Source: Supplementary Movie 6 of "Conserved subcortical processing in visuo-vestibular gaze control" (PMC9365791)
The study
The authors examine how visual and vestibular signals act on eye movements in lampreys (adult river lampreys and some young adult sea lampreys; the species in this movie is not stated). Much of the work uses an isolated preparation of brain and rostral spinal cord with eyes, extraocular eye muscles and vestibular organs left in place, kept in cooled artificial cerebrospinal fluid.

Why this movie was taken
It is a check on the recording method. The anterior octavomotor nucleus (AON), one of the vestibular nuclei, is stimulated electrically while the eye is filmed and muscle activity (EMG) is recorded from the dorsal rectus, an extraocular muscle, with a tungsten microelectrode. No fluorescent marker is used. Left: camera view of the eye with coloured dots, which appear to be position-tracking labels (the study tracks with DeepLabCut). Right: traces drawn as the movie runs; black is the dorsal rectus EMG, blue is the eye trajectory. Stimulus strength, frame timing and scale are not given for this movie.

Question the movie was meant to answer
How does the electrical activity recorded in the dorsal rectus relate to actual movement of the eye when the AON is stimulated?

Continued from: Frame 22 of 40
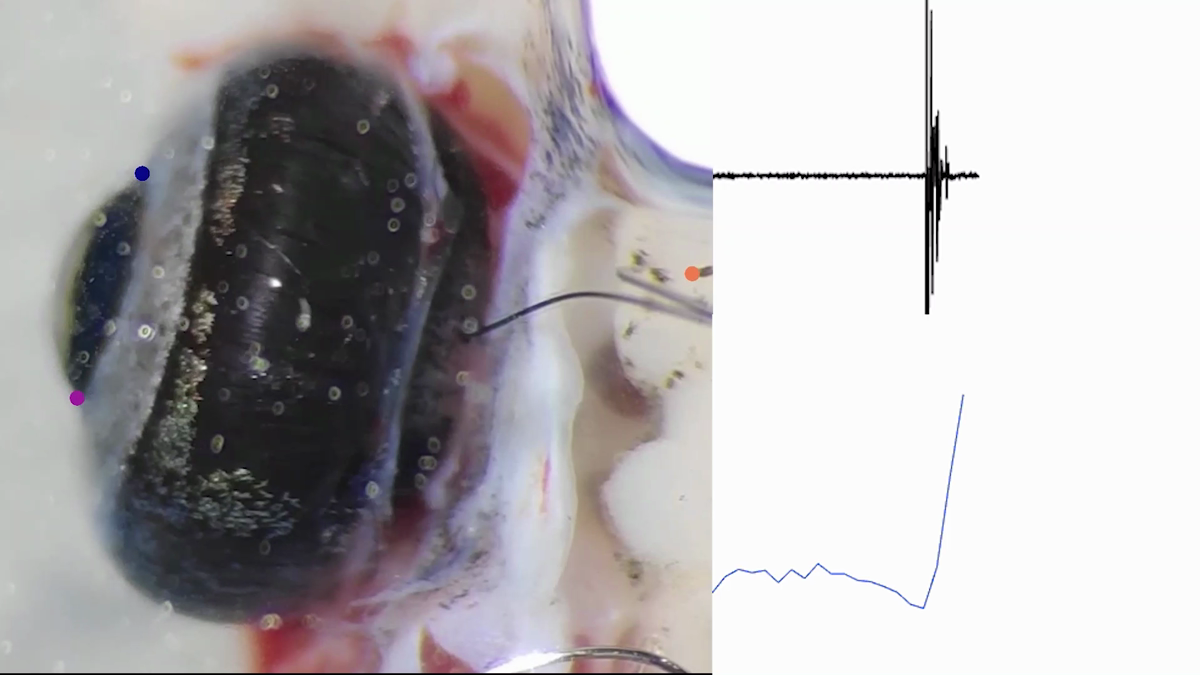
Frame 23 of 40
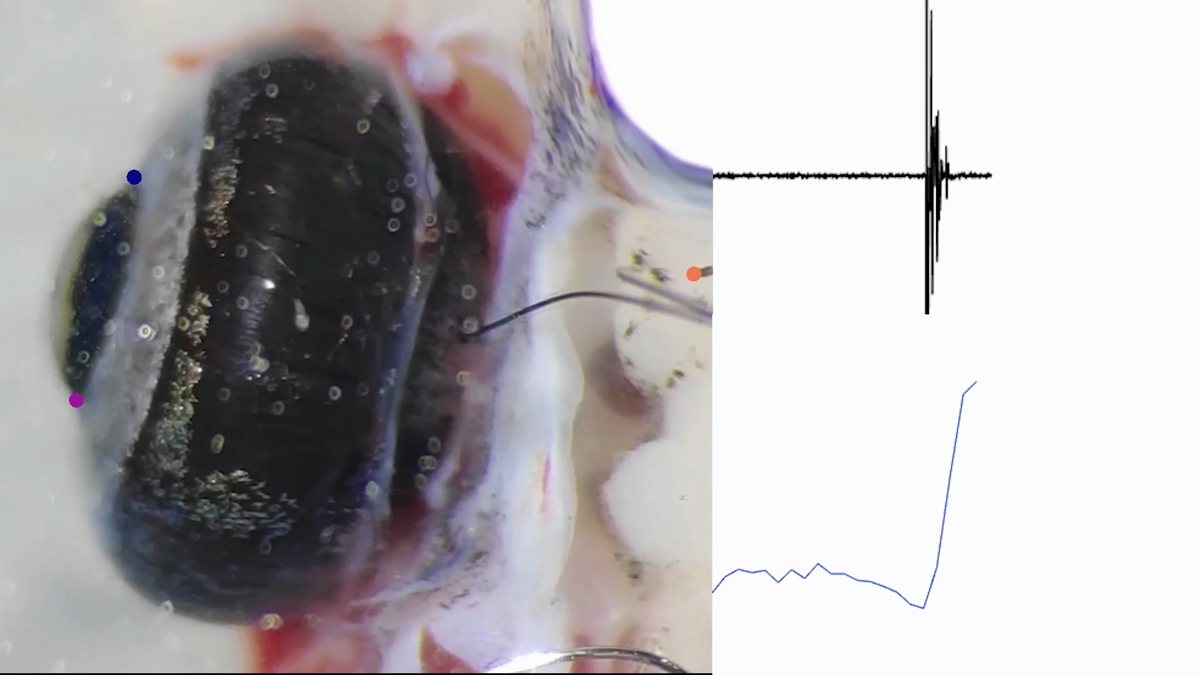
The eye is still relaxing toward its resting position with no detectable dorsal rectus activity, as expected if force is decaying and passive orbital tissue is recoiling. The EMG adds only flat baseline. Front pigment and back rim both move further from the head while the wire entry and cranial tissue stay nearly put, so the globe is moving within its orbit. A little over a third of the peak shift of the front pigment remains. The upper pupil-edge label now moves clearly outward while the lower one barely does, bringing the in-plane tilt back close to its resting value. The twist is thus recovering ahead of the headward displacement. Uneven recoil could do this, as could residual pull from an unrecorded muscle.

The eye trajectory bends sharply from a steep climb to a shallow one. Because it is drawn two frames late and smoothed, this bend reports the turning point the globe passed two to three frames earlier, so the trace and the visible movement agree in shape.

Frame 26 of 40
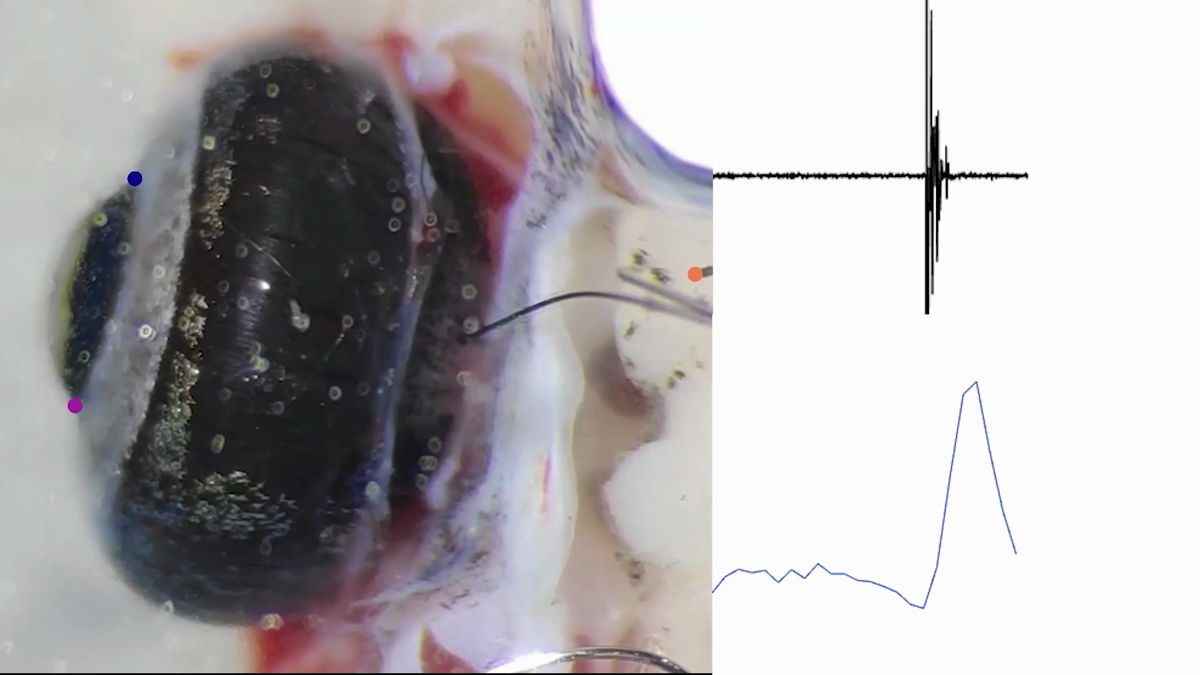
The eye is settling back toward rest after what looks like a single brief contraction, and its return is slowing. The dorsal rectus EMG stays flat, so renewed firing of the recorded fibres is not needed for the return. Pigment and the back rim move further from the head, mostly early in the interval, then nearly stop, while the wire entry and cranial tissue hold almost still; about a fifth of the front pigment's peak shift remains. This slowing suits waning muscle force and viscoelastic recoil of the orbital tissues, though an unrecorded antagonist could still contribute.

The eye trajectory now peaks and falls, in progressively smaller steps, recovering roughly three-quarters of its rise. Its downturn comes about three frames after the globe began returning, which is what a two-frame plotting delay and three-frame smoothing should give; the smoothing also makes its rise start early and its peak broad. The trace and the globe therefore report the same movement. On either clock the EMG burst ends before or near the movement's peak, but the delay cannot be resolved to better than about one frame.

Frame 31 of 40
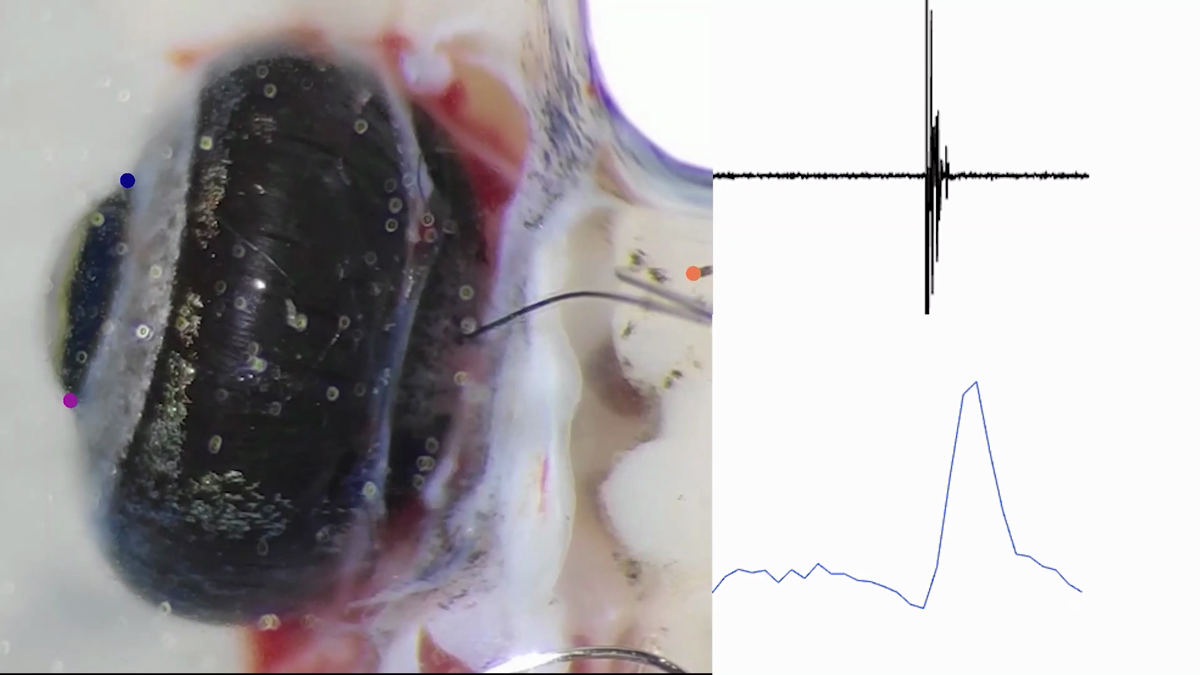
The eye is still creeping back toward its resting position, and the dorsal rectus stays electrically silent: its EMG adds only low, even baseline. The evoked response now looks like one brief twitch, with no sign of a second oculomotor volley to the recorded fibres.

The whole field drifts slightly away from the head side, carrying globe, wire and cranial tissue together. Measured against the head, the front pigment nevertheless keeps returning, from about a fifth to about a seventh of its peak shift, in small steady steps, and the back rim does the same by less. Before the stimulus, the globe showed no such motion relative to the head. Fast recoil followed by slow creep is what viscoelastic orbital tissue would produce once most muscle force has gone; a small remnant of force could also prolong it.

The eye trajectory stops falling steeply and enters a slow tail, recovering roughly nine-tenths of its rise and returning to about the level at which the recording began. The tail fits the creep in direction, but label jitter of similar size rides on it, so the pigment is the better evidence.

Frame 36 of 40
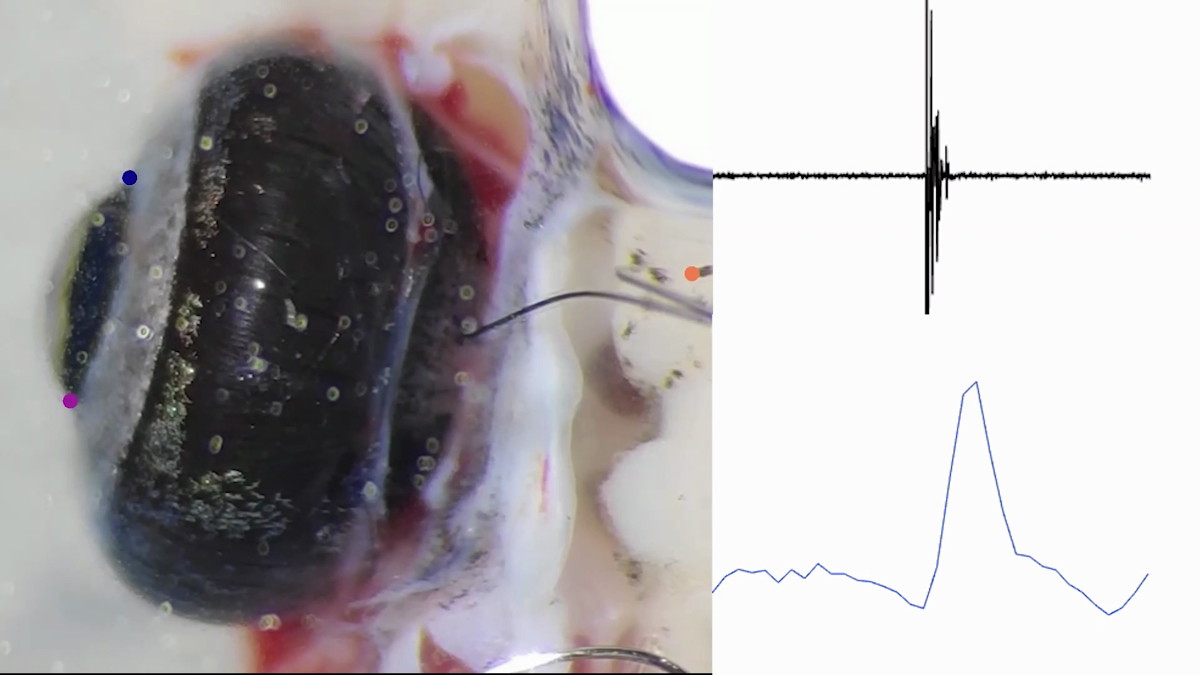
The dorsal rectus stays electrically silent and the eye is nearly at rest, so the response to AON stimulation still amounts to one brief twitch. The EMG adds only low, even baseline, with no volley that could start another contraction of the recorded fibres.

The eye trajectory finishes its slow fall just below its level at stimulus onset, then climbs back to about where it lay early in the recording. This rise is less than a fifth of the evoked peak and about as large as the slow decline before stimulation. It is not a new turn of the eye: measured against the head, the globe's pigment keeps creeping the other way, from about a seventh to about a tenth of its peak shift, while the pupil-edge and cranial labels wander against the tissue they mark. Label jitter therefore explains the rise.

The smooth creep of the pigment through this reversal supports slow viscoelastic recovery of the orbital tissues, perhaps with a last trace of muscle force, even though the plotted trace is too noisy to show it.

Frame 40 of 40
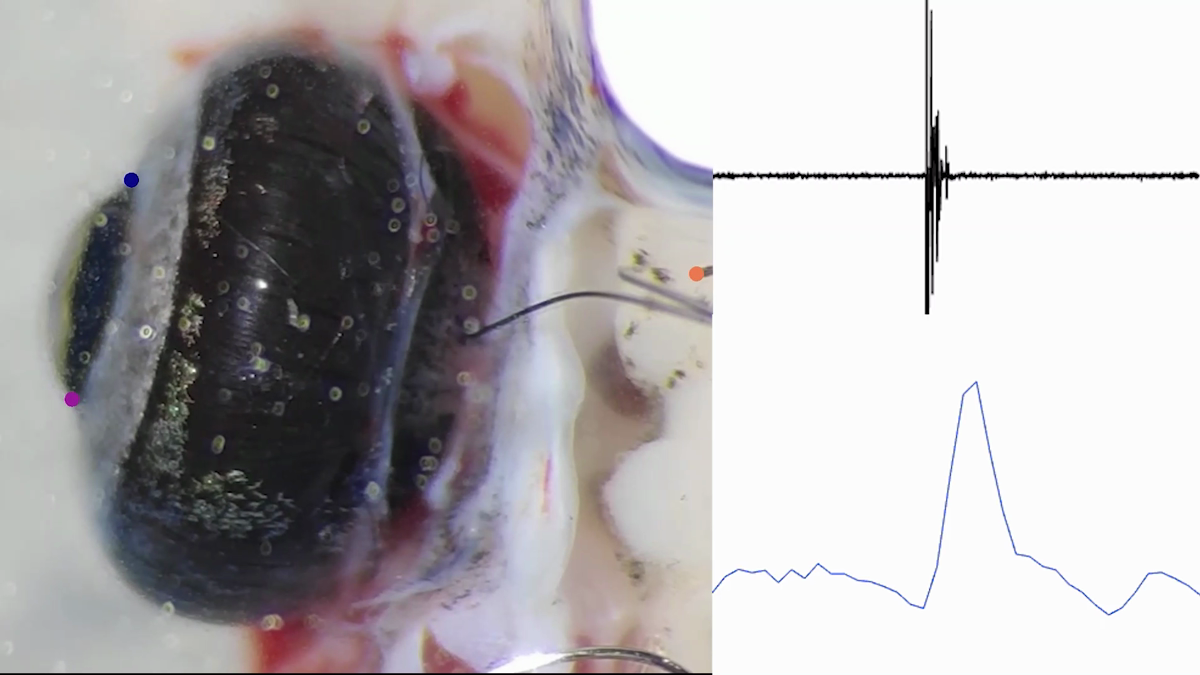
The eye ends almost at rest with the dorsal rectus still electrically silent, so no renewed oculomotor drive to the recorded fibres is visible. The whole field slides slightly toward the head, carrying pigment, labels and cranial tissue together, so this is drift. Measured against the head, the front pigment stays displaced by just under a tenth of its peak shift, and its creep has almost stopped. The orbit may be slow to give up the last of its stretch, or the eye may have settled at a slightly new passive position. The eye trajectory levels off, then declines gently to about where the recording began; as a distance between two labels it is largely blind to the shared drift, and changes this small are within its jitter.

Overall, one EMG burst after the probable AON stimulus accompanied the only large, fast eye movement, which outlasted the burst. This supports dorsal rectus activity as a marker of evoked movement, with muscle force and orbital mechanics shaping the slower displacement. One response cannot show whether burst size scales with movement, how much other muscles contributed, or how much of the tallest EMG deflections was stimulus current.

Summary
In the lamprey's vestibulo-ocular pathway, octavomotor nuclei such as the AON normally carry head-motion signals to oculomotor neurons, which make eye muscles contract and turn the eye against the head's motion. Here current probably replaced the vestibular input. Times are frame numbers, because real timing is not given.

From frames 1 to 17 the dorsal rectus was electrically quiet and the globe did not move relative to the head; only shared drift and label jitter appeared. At frame 18 a tall EMG deflection, probably stimulus artifact, marked AON activation, and the lower globe gave a first hint of movement. By frame 19 an uneven burst followed and the globe turned toward the head, with some apparent retraction. By frame 20 the burst was fading and the headward shift peaked; the tilt peaked at frame 21. From frame 21 the muscle was silent and the globe relaxed, probably through decaying force and elastic recoil of the orbit. About four-fifths of the return was complete by frame 26, and the rest crept back slowly, leaving just under a tenth at frame 40. No second burst appeared.

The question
The movie answers it partly. One dorsal rectus burst accompanied the only large, fast eye movement (frames 18–20), and the muscle was silent while the eye returned. The movement outlasted the burst, so EMG marks the drive to the muscle, while muscle force and orbital mechanics shape the slower displacement.

The plotted trajectory matches the distance between the upper pupil-edge label and the cranial label, averaged over three frames and drawn two frames late. This explains why it keeps rising while the globe already returns. Movement starts within about one frame of the deflection, but finer delays cannot be measured. One response cannot show whether burst size predicts movement size, separate artifact from muscle spikes, or exclude help from other muscles.

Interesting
1. The EMG burst ends with a small, separate volley (frame 20). It could reflect repeated motor neuron firing, a slower polysynaptic route, or a later stimulus pulse; in related work on an adult lamprey, each pulse of an AON train evoked dorsal rectus activity [PMC10640995]. Muscle origin is fairly likely, its cause uncertain. Logging stimulus times, blocking neuromuscular transmission and recording oculomotor neurons would distinguish these.

2. The globe seems to retract and tilt as well as rotate, its back rim bows (frames 19–20), and the tilt peaks one frame after the headward shift. The AON may recruit several muscles, or one muscle may pull unevenly. I am moderately sure of the deformation, but not of its cause. Multi-muscle EMG, a second camera view and selective nerve cuts would test this.

3. The eye does not hold its new position, and no sustained EMG follows. By contrast, the study's Movie 5 shows a long, slowly declining spike discharge during combined visual and vestibular roll, although its caption does not name the recorded structure. This brief drive probably engaged no lasting position-holding activity, unlike the neural integrators known in other vertebrates. Confidence is low: the stimulus may be too brief or the isolated circuit altered. Longer stimulus trains with motor neuron recordings, and comparison with the slow passive creep seen here, would help.

